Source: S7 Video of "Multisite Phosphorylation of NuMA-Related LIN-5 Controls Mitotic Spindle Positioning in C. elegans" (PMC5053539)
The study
LIN-5 (NuMA in mammals) belongs to a cortical complex that anchors the motor dynein, which pulls on microtubules reaching from the spindle poles to the cell cortex. The authors change phosphorylated residues of LIN-5 and test what this does to the spindle.

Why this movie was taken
It is a spindle-severing test of cortical pulling in a one-cell embryo. A UV laser is used to cut the spindle midzone at anaphase onset, and the movement of the two spindle poles is then tracked. Threonines 168 and 181 of LIN-5 are replaced by alanine, which cannot be phosphorylated. By the paper's method the mother also carried an egfp::lin-5 copy, removed by egfp RNAi. The single grey channel is GFP-tubulin (microtubules), spinning disk confocal, 100x objective, 20°C. One frame every 0.5 s, 85 frames, about 42 s. Anterior is left. No scale bar or printed clock; the frame of the cut is not stated.

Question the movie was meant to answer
After the spindle is cut, how do the anterior and posterior poles move, and how fast?

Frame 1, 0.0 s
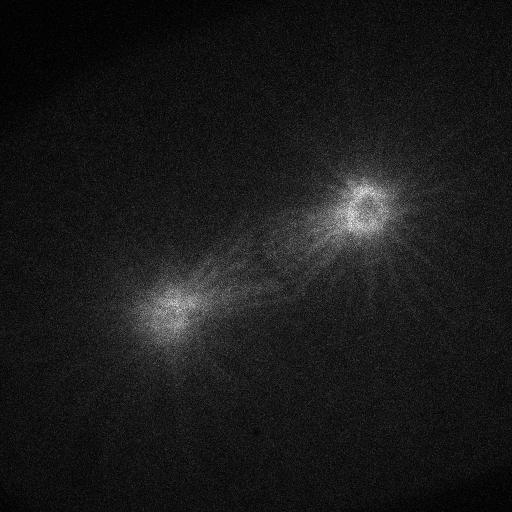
This is the first mitotic spindle of a one-cell C. elegans embryo. Each centrosome nucleates spindle microtubules toward the chromosomes and astral microtubules toward the cortex, where Gα, GPR-1/2 and LIN-5 anchor dynein. Dynein walking toward the minus ends, together with microtubule shrinkage, pulls each pole outward. In wild type, other work shows a stronger net pull on the posterior pole, which shifts the spindle backward and makes the first division unequal. The spindle linking the poles resists and masks these forces, so cutting the midzone lets each pole's speed report its own net pull. Here it asks how much pull LIN-5 supports when residues 168 and 181 cannot be phosphorylated.

For now the spindle looks intact and bipolar: GFP-tubulin fibres still join the poles, with no clear cut. It lies roughly parallel to the faint cell edge, so its tilt mostly reflects how the embryo is mounted. The posterior centrosome appears as a microtubule-rich ring around a dimmer core, with astral fibres radiating from it; the anterior one is more diffuse, perhaps slightly out of focus. The dim, fibre-poor middle probably holds the unlabelled chromosomes, fitting late metaphase or anaphase onset, but tubulin alone cannot settle which.

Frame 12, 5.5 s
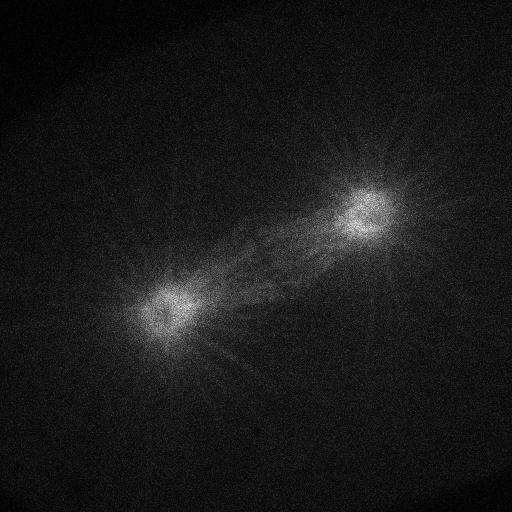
The spindle is still intact and holding its length, so outward pulling at the cortex and resistance within the spindle remain balanced. Fibres join the two halves throughout, with no sign of a cut, and the distance between the poles stays the same within measurement error. Anaphase spindle elongation is therefore not yet detectable, and these frames give a pre-cut baseline, not a measure of pulling force. The axis turns only a couple of degrees, mostly because the posterior pole drifts sideways. This could be a small imbalance in lateral pulling, but it is too slight to call rocking.

The anterior centrosome now also shows a dimmer core inside its microtubule shell, so its earlier diffuse look was mainly focus. Astral microtubules extend from both poles. One straight fibre from the anterior aster, running obliquely toward the lateral cortex, persists from about 2 s onward; it is probably a bundle or repeated growth along one track, and cortical contact is not resolved.

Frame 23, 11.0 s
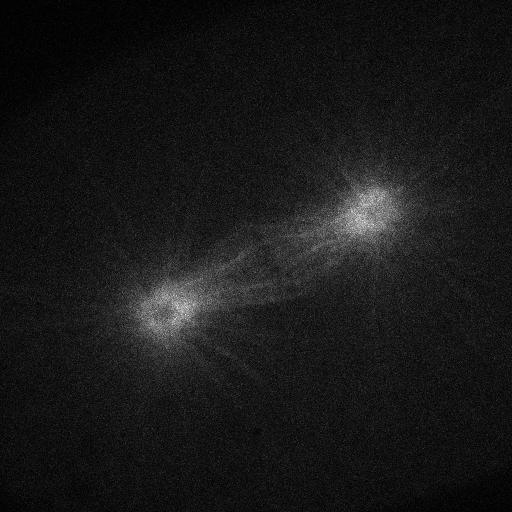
The spindle remains joined and is beginning to lengthen slowly, led by the posterior pole. The distance between the poles grows by about 3–4% over the interval, gradually, and the posterior centrosome supplies most of it while the anterior one moves outward only slightly. This could be the first anaphase elongation, or a small net pull shifting the spindle toward the posterior, although a focus change adds uncertainty. A severed spindle would be expected to come apart without its joining fibres, and nothing like that happens, so the cortical pull still acts against an intact spindle.

Between the poles, the spindle microtubules now resolve into distinct bundles running inward from each centrosome, with a dim zone crossing the middle. Unlabelled chromosomes that exclude tubulin probably account for that zone; the continuing fibres beside it and the lack of recoil argue against a cut. Sharper focus could explain the clearer bundles as well as real bundling. The axis keeps its angle, and both asters still send microtubules outward, including the persistent oblique anterior fibre, so there is no rocking here.

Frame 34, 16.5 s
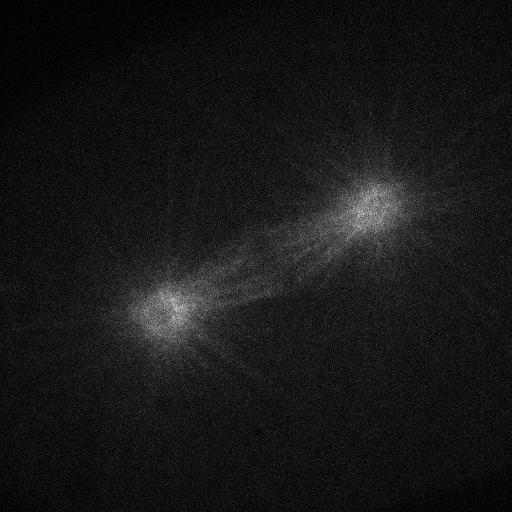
The intact spindle keeps lengthening slowly, and the posterior pole does essentially all of the moving. The distance between the poles grows by another 2% or so, while the anterior centrosome stays in place within error. Together with the similar posterior-led gain in the preceding interval, this makes a sustained slow elongation, of roughly 0.7–0.8 µm in 11 s if the spindle began near 13 µm. Early anaphase elongation with a net posterior pull would produce it; slow drift of focus is a weaker alternative. Resistance within the spindle still masks how hard each pole is pulled.

Microtubule bundles from each centrosome now end around a narrow, tubulin-poor band that crosses the spindle obliquely, clearest around 14–15 s. A single band, rather than two separating ones, probably marks chromosomes still aligned in one plate, fitting late metaphase or the very edge of anaphase. A cut could also leave a dark gap, but fibres still cross beside the band and neither pole recoils.

The astral arrays persist, including faint fibres from the anterior centrosome toward the anterior cortex and obliquely to the side. Their contacts with LIN-5–dynein are not visible. The blurred centrosome cores probably reflect a focus shift rather than a change in the centrosomes.

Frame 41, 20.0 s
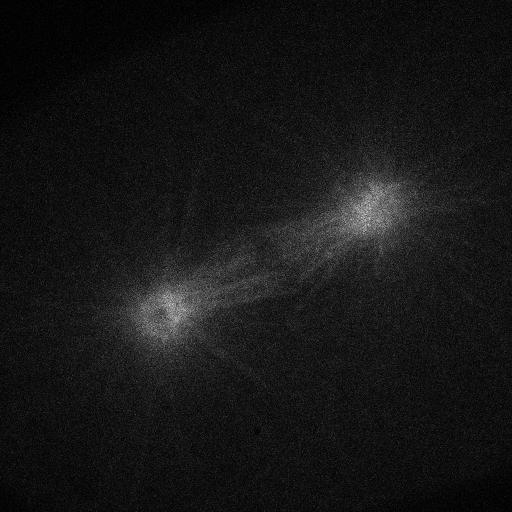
The spindle is still intact and its slow lengthening has nearly paused: pole-to-pole distance changes by only about 1%, within error, and the axis keeps its angle. What little movement there is now belongs to the anterior pole, so the earlier posterior lead does not continue here. With no recoil, cortical pulling is still held by the spindle's resistance, and this interval adds to the pre-cut baseline.

Kinetochore-side bundles from both poles continue to face one oblique, tubulin-poor band, which comes and goes in clarity but does not split or steadily widen. The chromosomes are therefore probably still together in one plate, though tubulin cannot exclude sister chromatids just starting to part.

Astral microtubules still give both centrosomes possible routes to cortical dynein. The oblique anterior fibre persists, a faint pair extends from the anterior aster toward the opposite lateral side, and a fibre runs from the posterior aster toward the posterior cortex. Microtubule reach therefore looks preserved in this LIN-5 mutant, but reach does not show force; only recoil after a cut can test that.

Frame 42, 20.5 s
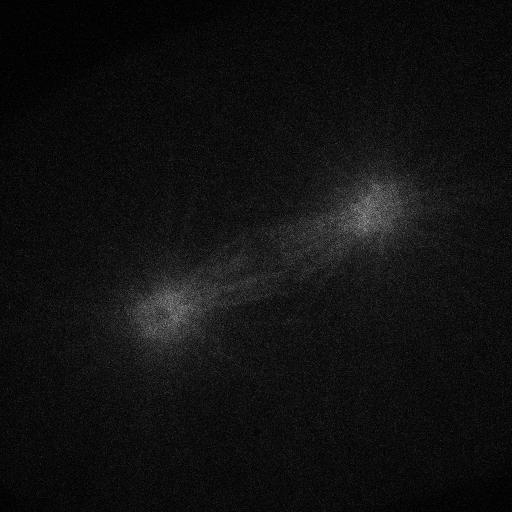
The spindle has not visibly responded over this half second. Both centrosomes stay in place within error and the axis keeps its angle, so neither pole shows recoil and the cortical pull is still not exposed.

GFP-tubulin dims abruptly in both asters, along the spindle bundles and in the cytoplasm alike. Microtubule breakdown is an unlikely cause, because it would release labelled tubulin into the cytoplasm rather than darken it too. A shortened or interrupted exposure is more likely, possibly as the UV laser fires, though that is a guess. The weaker signal also explains why the astral fibres and the posterior centrosome's structure are harder to see, so their loss cannot be read as detachment from cortical dynein.

Bundles from both poles still face the same tubulin-poor band, which has not clearly widened. A cut made within this interval could still be too recent to show pole movement; the coming frames must decide.

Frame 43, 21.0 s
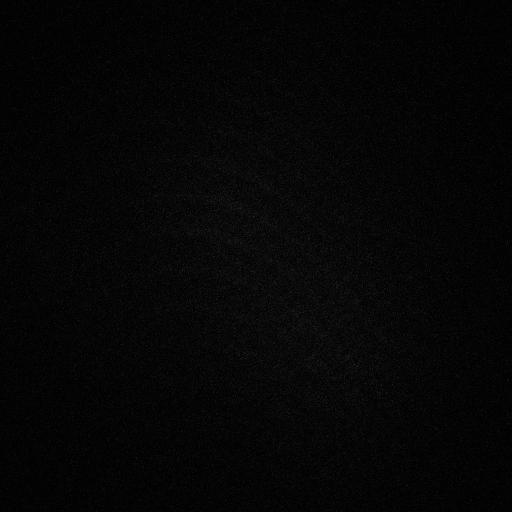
The spindle cannot be read at this moment: GFP-tubulin signal is lost from both centrosomes, the spindle bundles and the cytoplasm together, within half a second. No cellular process would do this. Depolymerising microtubules would leave labelled tubulin glowing in the cytoplasm, and a midzone cut would spare the asters. The faint residual glow runs across the spindle's former axis and has no paired asters, so it is probably stray light rather than a rotated or broken spindle.

This strengthens the view that the dimming at 20.5 s was an interrupted exposure. Imaging light or the camera path was probably blocked while the UV laser was aimed or fired, which would place the cut about now, but the cut itself is not visible. The last readable pole positions, at 20.5 s, therefore become the reference. Any recoil beginning in this gap would be hidden, so initial pole speeds must allow for the missing time.

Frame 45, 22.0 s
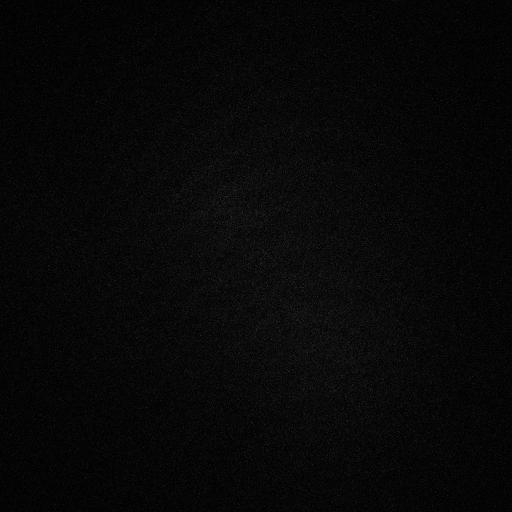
The spindle remains unreadable, so nothing can be said about how either pole moves during this second. GFP-tubulin shows no centrosomes, bundles or astral fibres, only a faint diffuse glow that brightens slightly and settles into two broad patches by 22.0 s. These patches lack asters, follow the same cross-axis band as the earlier glow and carry faint curved fringes, as scattered laser light would, so they should not be taken for two separated spindle halves.

The study's control recording goes dark for a similar time at the moment its spindle is cut, so light blocked during UV irradiation is the best explanation, although the cut itself is still inferred here. If the midzone is being severed now, cortical dynein could already be pulling the freed asters apart. After such cuts at anaphase onset, control poles move at about 0.5 µm/s at the anterior and 1.0 µm/s at the posterior (PMC2924899), so an unimpaired posterior pole could travel a micrometre or more before imaging returns. How far the poles have moved when they become readable will therefore itself test for a strong hidden recoil, though not for a true initial speed.

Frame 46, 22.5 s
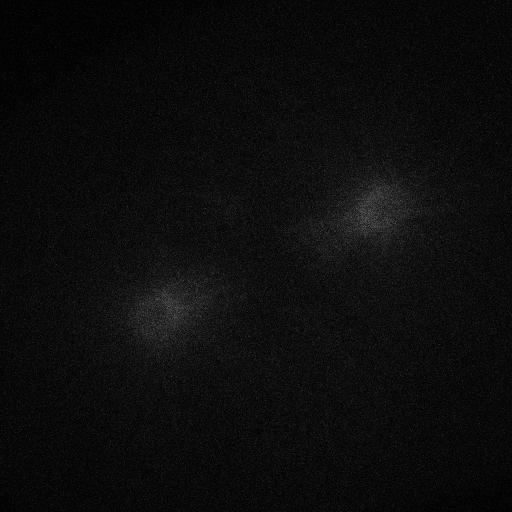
The two spindle halves reappear as separate asters with a broad tubulin-poor gap between them, so the midzone has probably been severed while the signal was blocked. GFP-tubulin marks both centrosomes again, and a short stub of spindle microtubules points inward from each, longer and more splayed on the posterior side. No fibres visibly join the stubs, and the gap takes up roughly a third of the pole-to-pole distance, where a narrow band lay before. Dim signal could hide surviving fibres, and UV bleaching alone could darken the middle, so the cut is likely rather than proved.

Both poles lie close to the spindle's former axis, which supports reading the earlier cross-axis patches as stray light. If the link is gone, cortical dynein is now pulling each aster unopposed by the other half. Yet the poles are only about 2% farther apart than when last seen 2 s ago, or 0.1–0.2 µm each if the spindle began near 13 µm. A recoil at control posterior speed could have lasted only a fraction of a second within the gap, so no large recoil has been missed. The blurred asters make this figure approximate.

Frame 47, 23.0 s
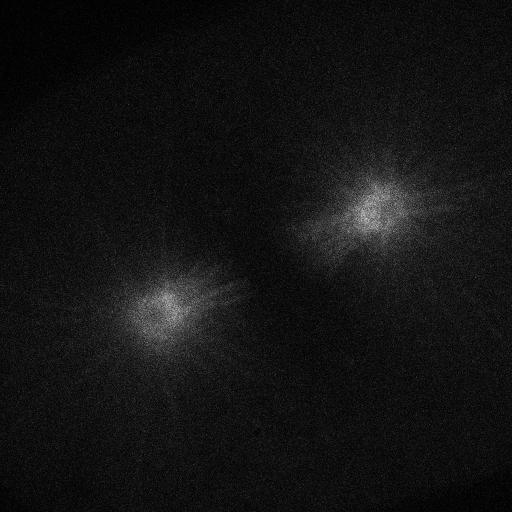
The spindle now looks severed more convincingly, but its poles have not measurably separated over this half second. As the GFP-tubulin signal recovers in both asters, the gap between them stays dark. Dim exposure therefore no longer explains the missing link. Thin bundles from the anterior centrosome and a broad, splayed posterior stub end on either side of it, with no visible bridge.

The darkness extends into the cytoplasm beside the spindle, so UV bleaching of tubulin probably contributes, and bleached but intact fibres are not excluded. This dark zone follows the earlier cross-axis glow, so both probably mark where the UV light fell.

Both asters survive, with fibres still reaching outward, most clearly from the posterior pole toward the posterior cortex, so dynein still has possible tracks. At control posterior speed a pole would move about half a micrometre in this interval, which should be detectable, and no such shift appears. With the small net separation across the dark period, this already points to a weak early recoil, though pulling could still build up over the next seconds.

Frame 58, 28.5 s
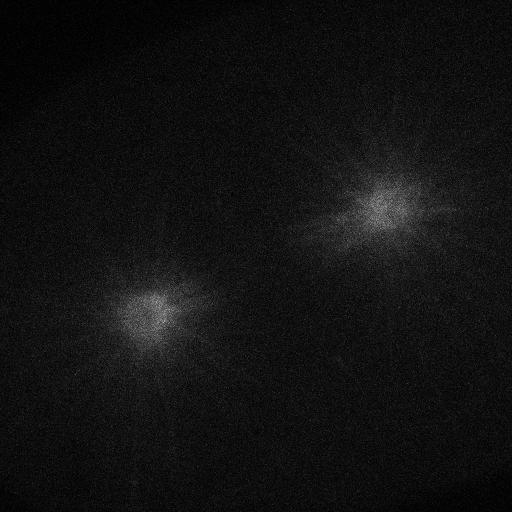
The severed halves are now drifting apart, so the cut has released outward movement, but the recoil is slow. Pole-to-pole distance grows by about 7% in 5.5 s, with only a mild quickening of the anterior pole near 25 s. Both centrosomes move outward, the anterior one if anything slightly farther, so a stronger posterior pull is not evident. Assuming a typical spindle length of about 13 µm, each pole averages roughly 0.1 µm/s and peaks below 0.2 µm/s. In the study's control recording, on the same assumed scale, the poles peak near 0.5 µm/s at the anterior and 0.8 µm/s at the posterior within about 3 s of imaging returning. This suggests weak net cortical pulling with unphosphorylatable LIN-5, and the small shift across the dark period leaves little room for a hidden fast phase.

The inward stubs fade and shorten, and no fibres rejoin them across the widening gap. Freshly cut plus ends probably lack their stabilising caps and depolymerise, although defocus adds to the dimming. The gap's diffuse tubulin signal recovers within a few seconds without fibres returning, so bleaching alone no longer explains the missing link. Astral microtubules persist at both poles, so lost tracks are not an obvious cause of slow motion; fewer or weaker dynein attachments are more plausible.

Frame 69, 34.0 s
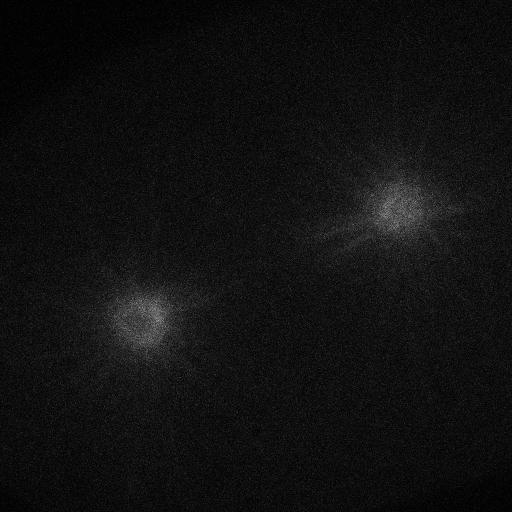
The severed halves are still being drawn apart, slowly, but now the posterior pole moves farther. Pole-to-pole distance grows by another 6% or so, with no stall. On the same assumed spindle length, the posterior pole averages about 0.11 µm/s and the anterior about 0.06 µm/s, reversing the slight anterior lead of the preceding interval. The posterior pole also drifts to one side of the spindle axis, by about half its outward movement, so its net pull is not purely axial. Its briefly faster movement, still below 0.2 µm/s, hints at posterior-biased pulling, but one interval cannot establish a bias. The roughly steady overall separation suggests a weak net pull working against cytoplasmic drag.

No microtubules reconnect the halves. The anterior stub has thinned to a few very faint fibres, while the posterior one persists as two thin, splayed bundles, probably surviving kinetochore or spindle fibres. Both asters keep faint outward fibres. The anterior centrosome again shows a tubulin-poor core inside its microtubule shell, which could reflect focus or changing centrosome structure.

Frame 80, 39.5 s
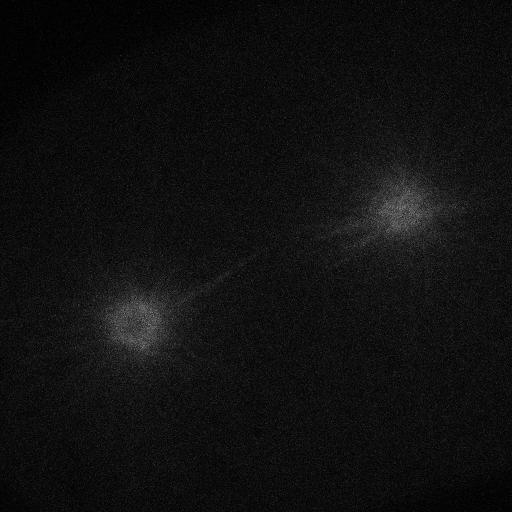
The severed halves are still separating, but they slow partway through this interval. The earlier pace continues until about 36 s; after that each pole averages only about 0.04 µm/s on the assumed scale, and the posterior one nearly stops for a second or two. Overall the poles move about 4–5% farther apart in 5.5 s. The anterior pole takes the slightly larger share, so the posterior lead at 34.0 s is not sustained.

Meanwhile, a microtubule bundle appears in the gap. A thin, straight fibre from the anterior centrosome, very faint at 35–36 s and clear by 38 s, reaches toward the splayed posterior bundles, though contact is not resolved. Its visible end advances by roughly 3 µm in a few seconds, which roughly fits regrowth at known embryonic rates, about 0.7 µm/s (PMC5071606). However, the fibre also brightens near its base as it lengthens, so bundling or an older fibre drifting into focus is equally possible. The slowing begins before the fibre can be seen spanning the gap, so a new link is an unlikely cause; weak pulling against drag is simpler.

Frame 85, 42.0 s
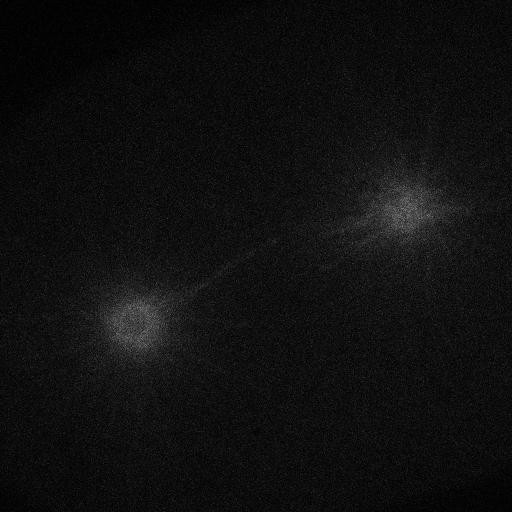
The severed halves are moving apart only slowly: the pole-to-pole distance grows by 1–2% over 2.5 s, which is close to measurement error. Both poles contribute about equally. This rate, about 0.04 µm/s per pole, matches the pace since 36 s, so further slowing cannot be claimed.

The anterior centrosome keeps its fibre, whose outer part is brighter though its visible end has advanced little. It still does not clearly join the posterior bundles, so there is no evidence that a new link is holding the poles back. Both asters retain outward microtubules.

Since the last frame before the cut, the poles have moved apart by roughly a quarter, or about 0.08 µm/s each on the assumed scale, with equal shares along the spindle axis; the posterior pole has also drifted nearly a micrometre to one side. Peaks stay below 0.2 µm/s, against roughly 0.5 and 0.8 µm/s in the study's control recording. Net pull thus looks weak and nearly symmetric with unphosphorylatable LIN-5. Some of this slow movement could be independent of LIN-5. The dark period still blurs the first moments, but its small net shift leaves little room for a strong burst.

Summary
In the one-cell embryo, cortical LIN-5–dynein pulls on astral microtubules, while the spindle between the poles resists; severing that link exposes each pole's net pull. From 0 to 20 s the GFP-tubulin spindle stayed joined without rocking. It lengthened slowly by about 7–8%, mostly between 5.5 and 16.5 s and mostly by posterior pole movement. A tubulin-poor band probably marked chromosomes still in one plate. GFP-tubulin dimmed at 20.5 s and was unreadable from 21.0 to 22.0 s, probably because imaging was interrupted for the UV cut, as in the study's control recording; the cut is inferred rather than seen.

Separate asters reappeared at 22.5 s, only about 2% farther apart. The gap widened without visible rejoining, even as its diffuse tubulin signal recovered, which supports true severing over bleaching alone. The poles separated slowly until about 36 s, then more slowly still, ending about a quarter farther apart than before the cut. Astral fibres persisted at both poles, so loss of dynein's tracks is not an obvious cause; fewer or weaker LIN-5–dynein attachments probably explain the slow motion.

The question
After the cut, both poles move outward by equal amounts along the spindle axis, with the lead changing between intervals and the posterior pole also drifting sideways (compare 20.5, 28.5, 34.0 and 42.0 s). Without a scale bar, speed is an estimate: assuming a 13 µm spindle, each pole averages about 0.1 µm/s to 36 s, then about 0.04 µm/s, and peaks near 0.16–0.17 µm/s. On the same scale, the study's control recording peaks near 0.5 µm/s at the anterior and 0.8 µm/s at the posterior, close to published control values of 0.53 and 1.0 µm/s (PMC2924899). The mutant is thus roughly three- to fivefold slower and has lost the usual posterior advantage. The small net shift across the 21.0–22.0 s blackout leaves little room for a hidden burst. Weak pulling fits a need for T168/T181 phosphorylation, and the study's recording with serines at these sites recoils fast. However, its recording with phosphate-mimicking aspartates is also slow, so these movies cannot separate lost phosphorylation from altered residues. Single embryos cannot settle the effect, and some slow movement may not depend on LIN-5.

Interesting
1. The anterior centrosome shows a thin fibre in the gap, very faint at 35–36 s, clear by 38 s and still present at 42.0 s. It could be regrowth, or an older fibre entering focus. The slowing begins before it spans the gap, so it probably does not cause it. Confidence is moderate for the fibre, low for any mechanical role. Test: track EBP-2 comets in z-stacks, then cut the fibre and look for renewed recoil.

2. The posterior spindle stub outlasts the anterior one, which is reduced to very faint fibres by 34 s. The cut may have fallen off-centre, or surviving kinetochore attachments may stabilise posterior fibres. Confidence is moderate for the difference, low for the cause; focus may contribute. Test: label histone and kinetochores, and vary the cut position.

3. The posterior pole leads elongation before the cut (5.5–16.5 s), yet the two poles share the separation equally afterwards. Some posterior bias may survive in this mutant but be too weak to show once each aster moves alone, or the whole spindle may simply have been shifting backward. Confidence is moderate for the movement, low for the cause. Test: track both poles against the cell outline in many mutant and control embryos, cut and uncut.

